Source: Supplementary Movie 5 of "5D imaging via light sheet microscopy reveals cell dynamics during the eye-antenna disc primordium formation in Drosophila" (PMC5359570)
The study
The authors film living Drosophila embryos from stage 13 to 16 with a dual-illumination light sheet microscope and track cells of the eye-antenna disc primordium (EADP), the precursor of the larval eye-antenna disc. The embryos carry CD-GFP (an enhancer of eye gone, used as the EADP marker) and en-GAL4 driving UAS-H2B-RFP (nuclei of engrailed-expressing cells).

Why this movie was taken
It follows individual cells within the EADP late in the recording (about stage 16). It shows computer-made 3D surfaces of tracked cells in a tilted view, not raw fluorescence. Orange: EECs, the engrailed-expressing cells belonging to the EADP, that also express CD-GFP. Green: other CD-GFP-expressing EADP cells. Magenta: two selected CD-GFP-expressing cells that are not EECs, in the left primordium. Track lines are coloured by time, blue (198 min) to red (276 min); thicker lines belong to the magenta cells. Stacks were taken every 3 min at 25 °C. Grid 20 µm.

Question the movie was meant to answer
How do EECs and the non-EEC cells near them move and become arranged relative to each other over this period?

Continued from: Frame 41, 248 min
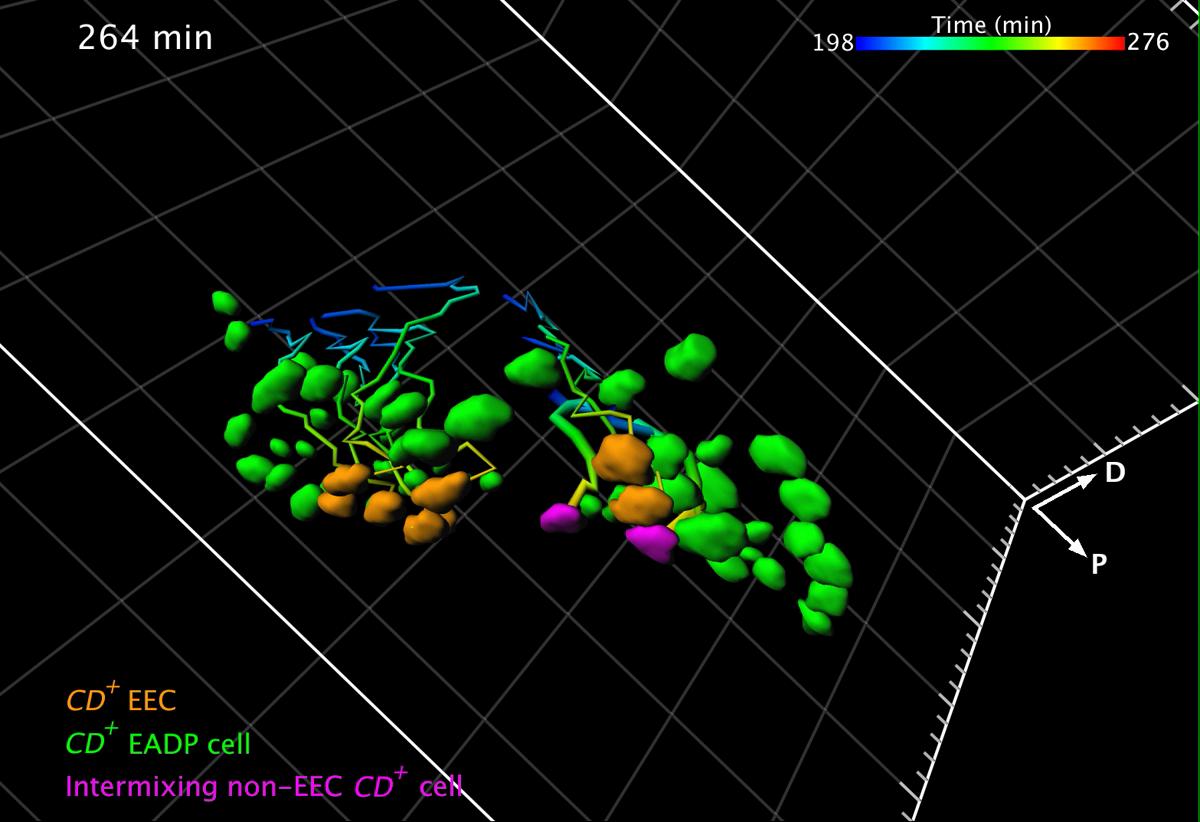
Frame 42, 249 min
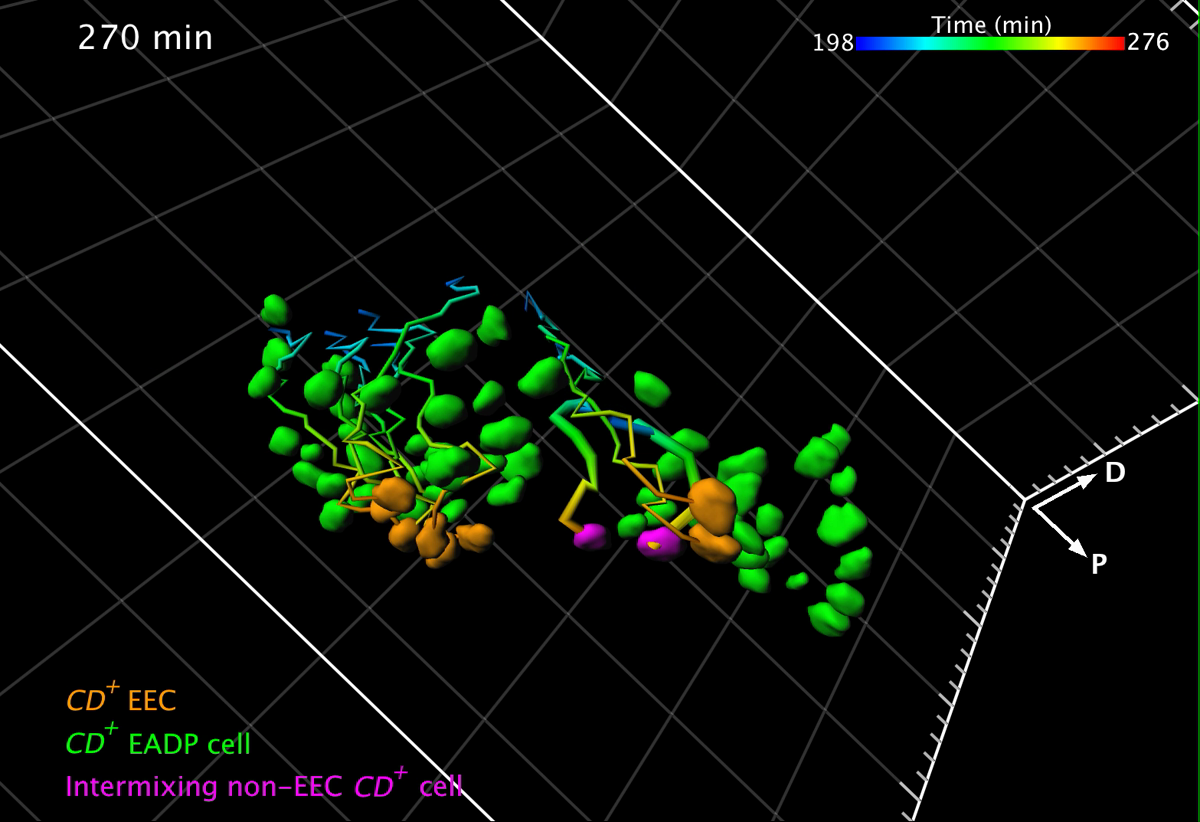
The left primordium's posterior EECs now overtake the selected non-EECs, the largest neighbour shift so far. From 264 to 270 min on the movie's clock, both EECs move posteriorly by about 8 to 10 µm, about two cell widths, and slightly toward the midline. The leading selected cell barely moves, while the lagging one advances by less than a cell width and narrows the pair's spacing. The hindmost EEC therefore no longer lies between the pair, as it did at 258 min; it now lies posterior-dorsal to the leading cell, still close beside it. Both selected cells are left in the space between the posterior EEC pair and the anterior EEC group, inside the EEC territory at whose posterior edge they started.

Shared transport alone would not let EECs outrun adjacent cells, so the populations are probably slipping past one another by junction exchange or crawling, driven actively or by uneven tissue pull. The EECs now lie against posterior non-EECs, though overlap in depth could exaggerate this contact.

The anterior EECs shift the same way by about half as much and remain clustered. A common posterior flow probably carries the whole row, and local mixing is strongest where the posterior EEC pair pulls away from the rest.

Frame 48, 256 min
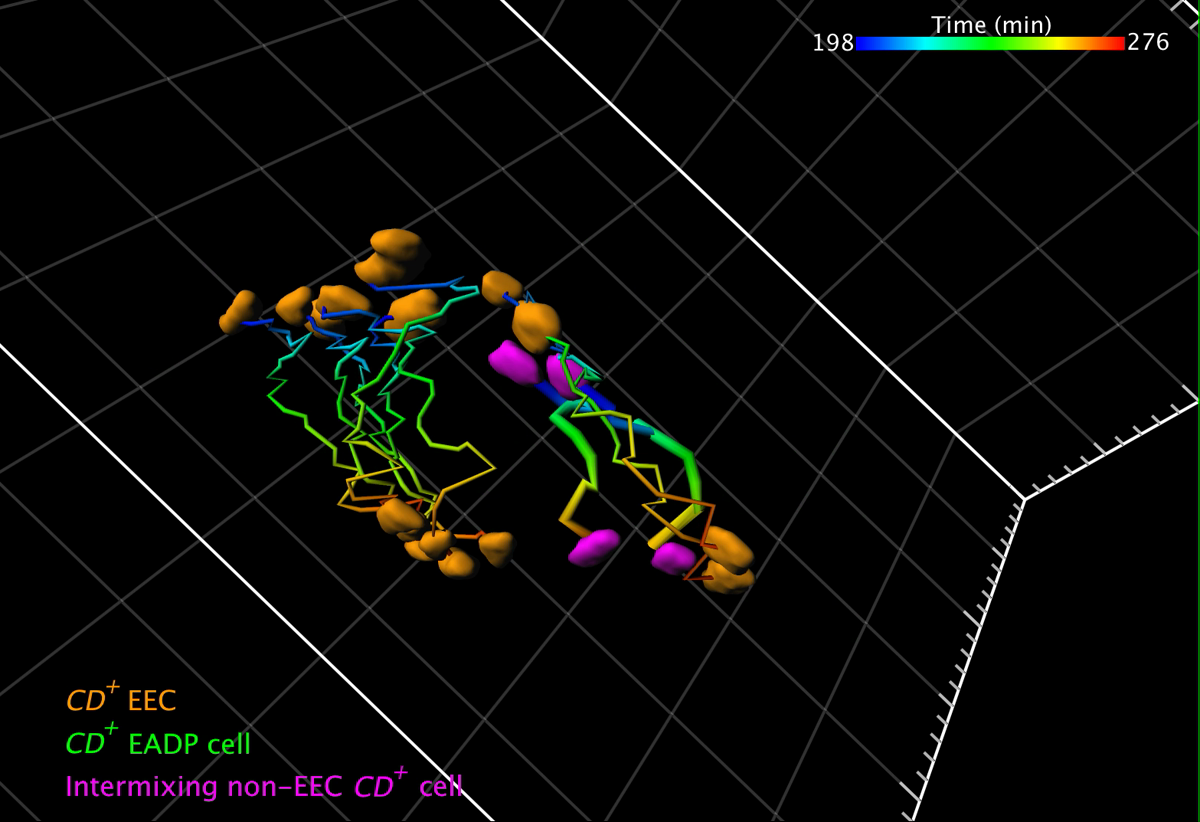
The left primordium ends with the selected non-EECs inside the EEC territory and the order along the body axis reversed. From 270 to 276 min on the movie's clock, both posterior EECs move posteriorly and slightly ventrally, again outpacing the selected non-EECs. A small non-EEC lies between the selected pair, and other non-EECs now pack closely behind the EECs.

The closing view overlays first and last positions, so the doubled cells are not divisions or new recruits. The two EECs started anterior-dorsal to the selected pair and finished posterior to it, having travelled about 33 and 36 µm, against 21 and 22 µm for the selected cells. The pair itself ends slightly wider apart, about 8 µm instead of 6. This net change makes local slippage, probably by junction exchange or crawling, hard to avoid on top of shared transport.

The two EECs finish side by side, so they did not scatter individually. But the gap between them and the anterior EEC group has opened from roughly 10 to 24 µm, and both selected cells lie in it. EECs that began as one row are thus split by non-EECs, which fits the authors' label of intermixing. The anterior EECs meanwhile converge into a compact cluster, perhaps through adhesion or tissue flow.

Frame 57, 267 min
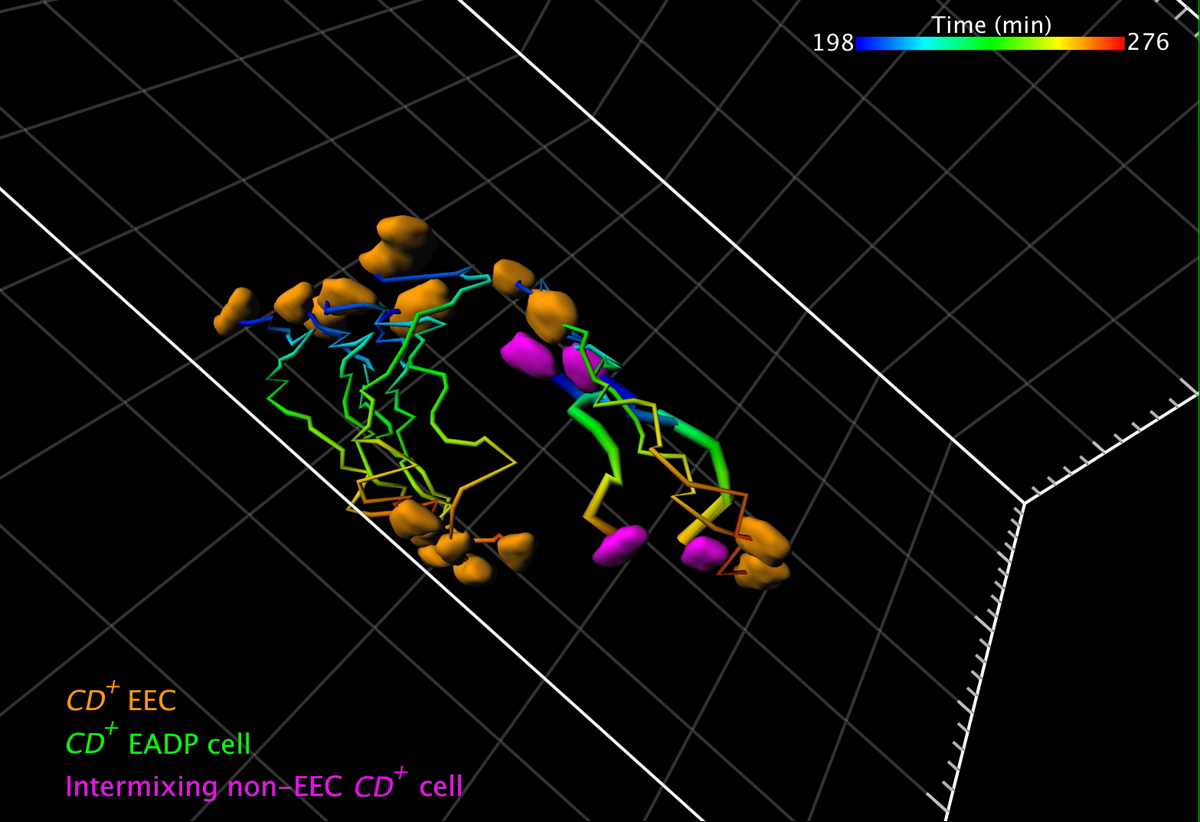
The left primordium did not change over this interval: only the view turns, with the tracks already complete at 276 min and first and last cell positions still overlaid. The turn is small, so it tests depth only weakly, but the main result survives it. The two EECs still start anterior-dorsal to the selected non-EECs and finish beyond them beside the leading one, having gone about one and a half times as far, and the pair still ends wider apart than it began.

The finished tracks also show a route: in projection the EEC paths run between the two selected cells' paths for much of the period, then cross the leading cell's path late on. That could mean the EECs passed through the pair, but their paths stay about 4 to 6 µm dorsal to the lagging cell, about a cell width, so passing along the pair's dorsal side, exchanging junctions within a moving sheet, fits at least as well. Crossing paths need not mean contact, because cells can pass at different times or depths.

The anterior EECs still converge, from a spread of about 20 µm to about 11 µm when depth is included, so their tightening is not just a viewing effect.

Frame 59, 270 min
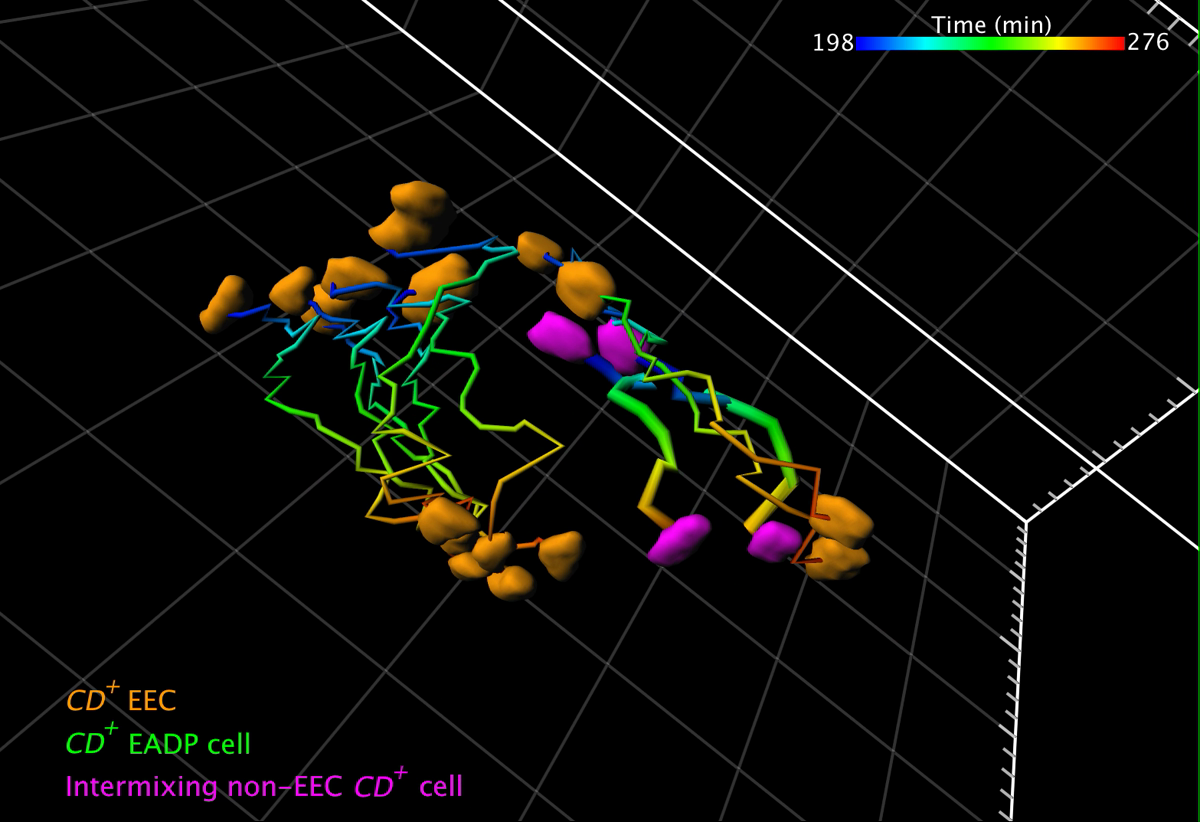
The left primordium made no new movement over this interval: the tracks are already complete and the same first and last cell positions turn together with the grid. Their relative order holds from this further angle, so the EECs overtaking the selected non-EECs is unlikely to be a trick of one viewpoint.

The tracks' time coding shows when this happened. The EECs' late segments are long and sharply angled, while the selected cells' are short: after 252 min the two EECs advance a further 17 to 20 µm posteriorly and the selected cells only 1 to 4 µm. Much of the EEC lead therefore came near the end, probably as bursts of local slippage added to shared transport.

Where EEC paths cross the leading cell's path, the EEC segments are later, so the EECs probably crossed ground that cell had already left, passing dorsal to it. Path crossing is therefore weak evidence that they squeezed directly between the pair, and junction exchange itself remains inferred.

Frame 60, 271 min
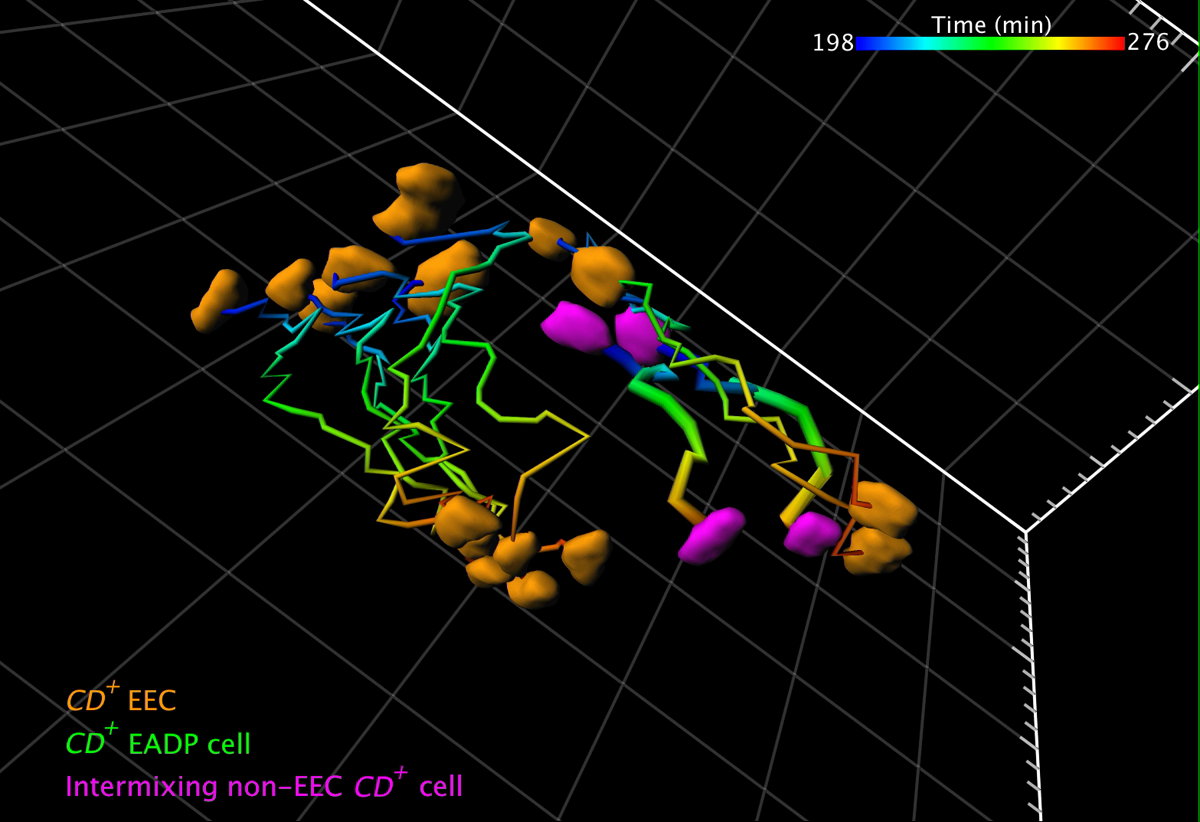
The left primordium made no new movement: the same first and last cell positions and finished tracks simply turn a little further with the grid, so this interval cannot test whether cells touched or exchanged junctions.

The tracks do show that its cells moved on different schedules. By mid-period, about 237 to 240 min, both EECs had advanced only about 7 to 10 µm posteriorly, roughly a quarter of their final distance, along short, zigzag early paths. The leading selected non-EEC had by then covered about 15 of its 21 µm, and the lagging one, slowed by doubling back, about 10 of 19 µm. The EECs then made most of their journey in the second half. A single shared push at one rate would not produce this, so head-involution transport was probably combined with local slippage or uneven tissue pull. The early zigzags could partly be position error in segmentation.

Because the two selected cells also differ from each other, EEC identity alone probably does not set the timing.

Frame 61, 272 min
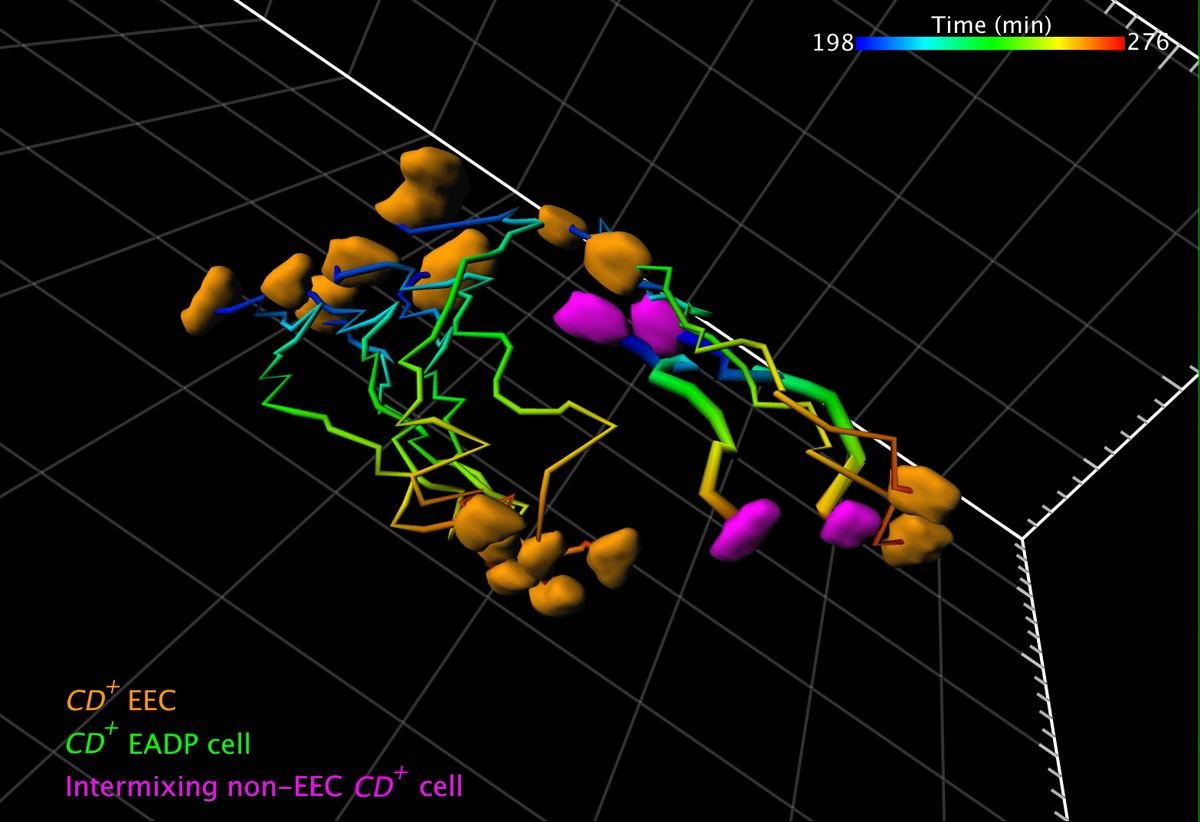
The cells of the left primordium made no new movement: their finished tracks and overlaid first and last positions only turn further with the grid, and the order reached at 276 min holds, with the two EECs side by side just beyond the leading selected non-EEC.

The completed tracks do show that cells of both identities shared one change of direction. Between about 258 and 264 min by the movie's clock, both selected non-EECs turn sharply outward toward the flank and ventrally, both neighbouring EECs step the same way, and so does the anterior-group EEC that had strayed toward the selected cells. In the companion dorsal view of this embryo, trunk stripes and the other side's primordium swing the same way in the same 6 min, so a roll or twitch of the whole embryo explains this synchrony better than a pull within the primordium. Afterward the EECs take much longer posterior steps than the selected cells, which a whole-body roll cannot produce; local slippage or uneven pull probably adds to it.

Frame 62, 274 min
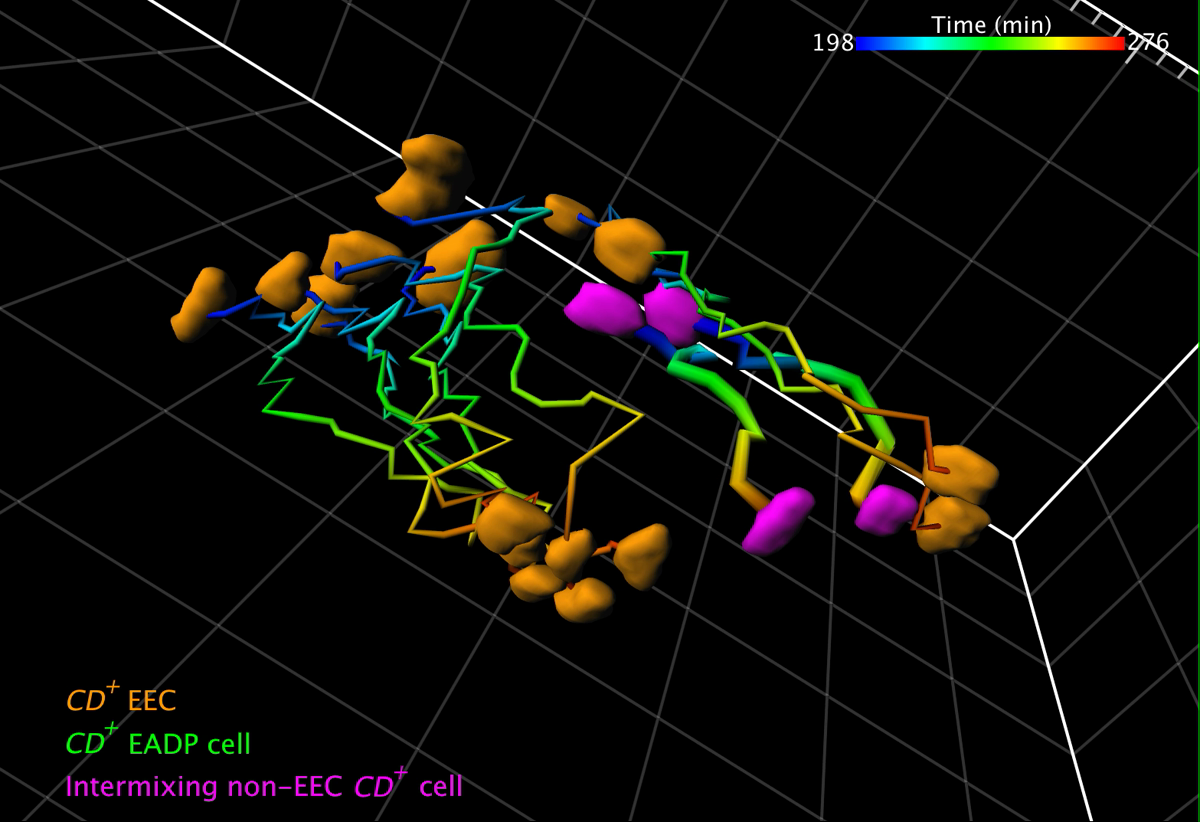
The cells of the left primordium made no new movement: the tracks are complete, and the overlaid first and last positions only turn and enlarge slightly with the grid. The order survives, with both EECs just beyond the leading selected non-EEC.

Taken over the whole period, EECs keep or gain close EEC company but in two separate groups. The posterior two start as neighbours, follow similar late routes and end touching or nearly so, while the selected non-EECs start side by side and finish apart. The anterior six or so start spread out and end in a compact cluster; overlapping surfaces hide their exact number, so loss or division cannot be excluded by counting. Between the groups the EEC row has opened, with the selected cells in the opening. Engrailed-linked differences in adhesion could hold each group together, as proposed at compartment boundaries elsewhere, but converging tissue flow would also do so, and adhesion among EECs clearly did not keep the row whole. The closing view omits the other non-EECs, and the selected pair was chosen for intermixing, so it cannot show whether cohesion is special to EECs.

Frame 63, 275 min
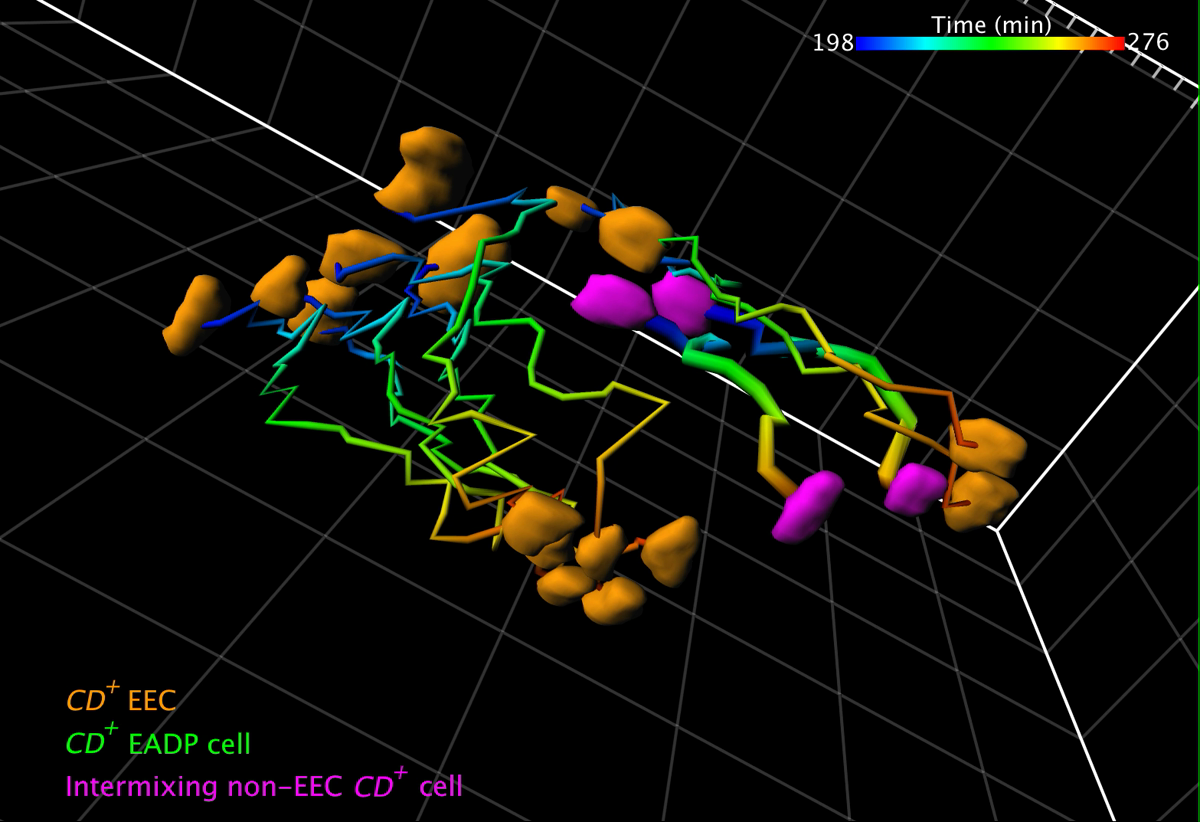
The cells of the left primordium made no new movement: completed tracks and overlaid first and last positions only turn slightly with the grid, and the two posterior EECs still finish together just beyond the leading selected non-EEC.

The late tracks do add something about that EEC pair. Both EECs take a long posterior step, turn ventrally and outward, then make a much shorter final step, along nearly parallel paths. They were therefore probably carried or pulled together at the end, either because they adhere to each other or because they lie in the same moving patch of tissue. Parallel paths cannot separate these, and a whole-embryo shift could account for part of the shared turn, but not for the long posterior step, which the selected cells beside them did not share.

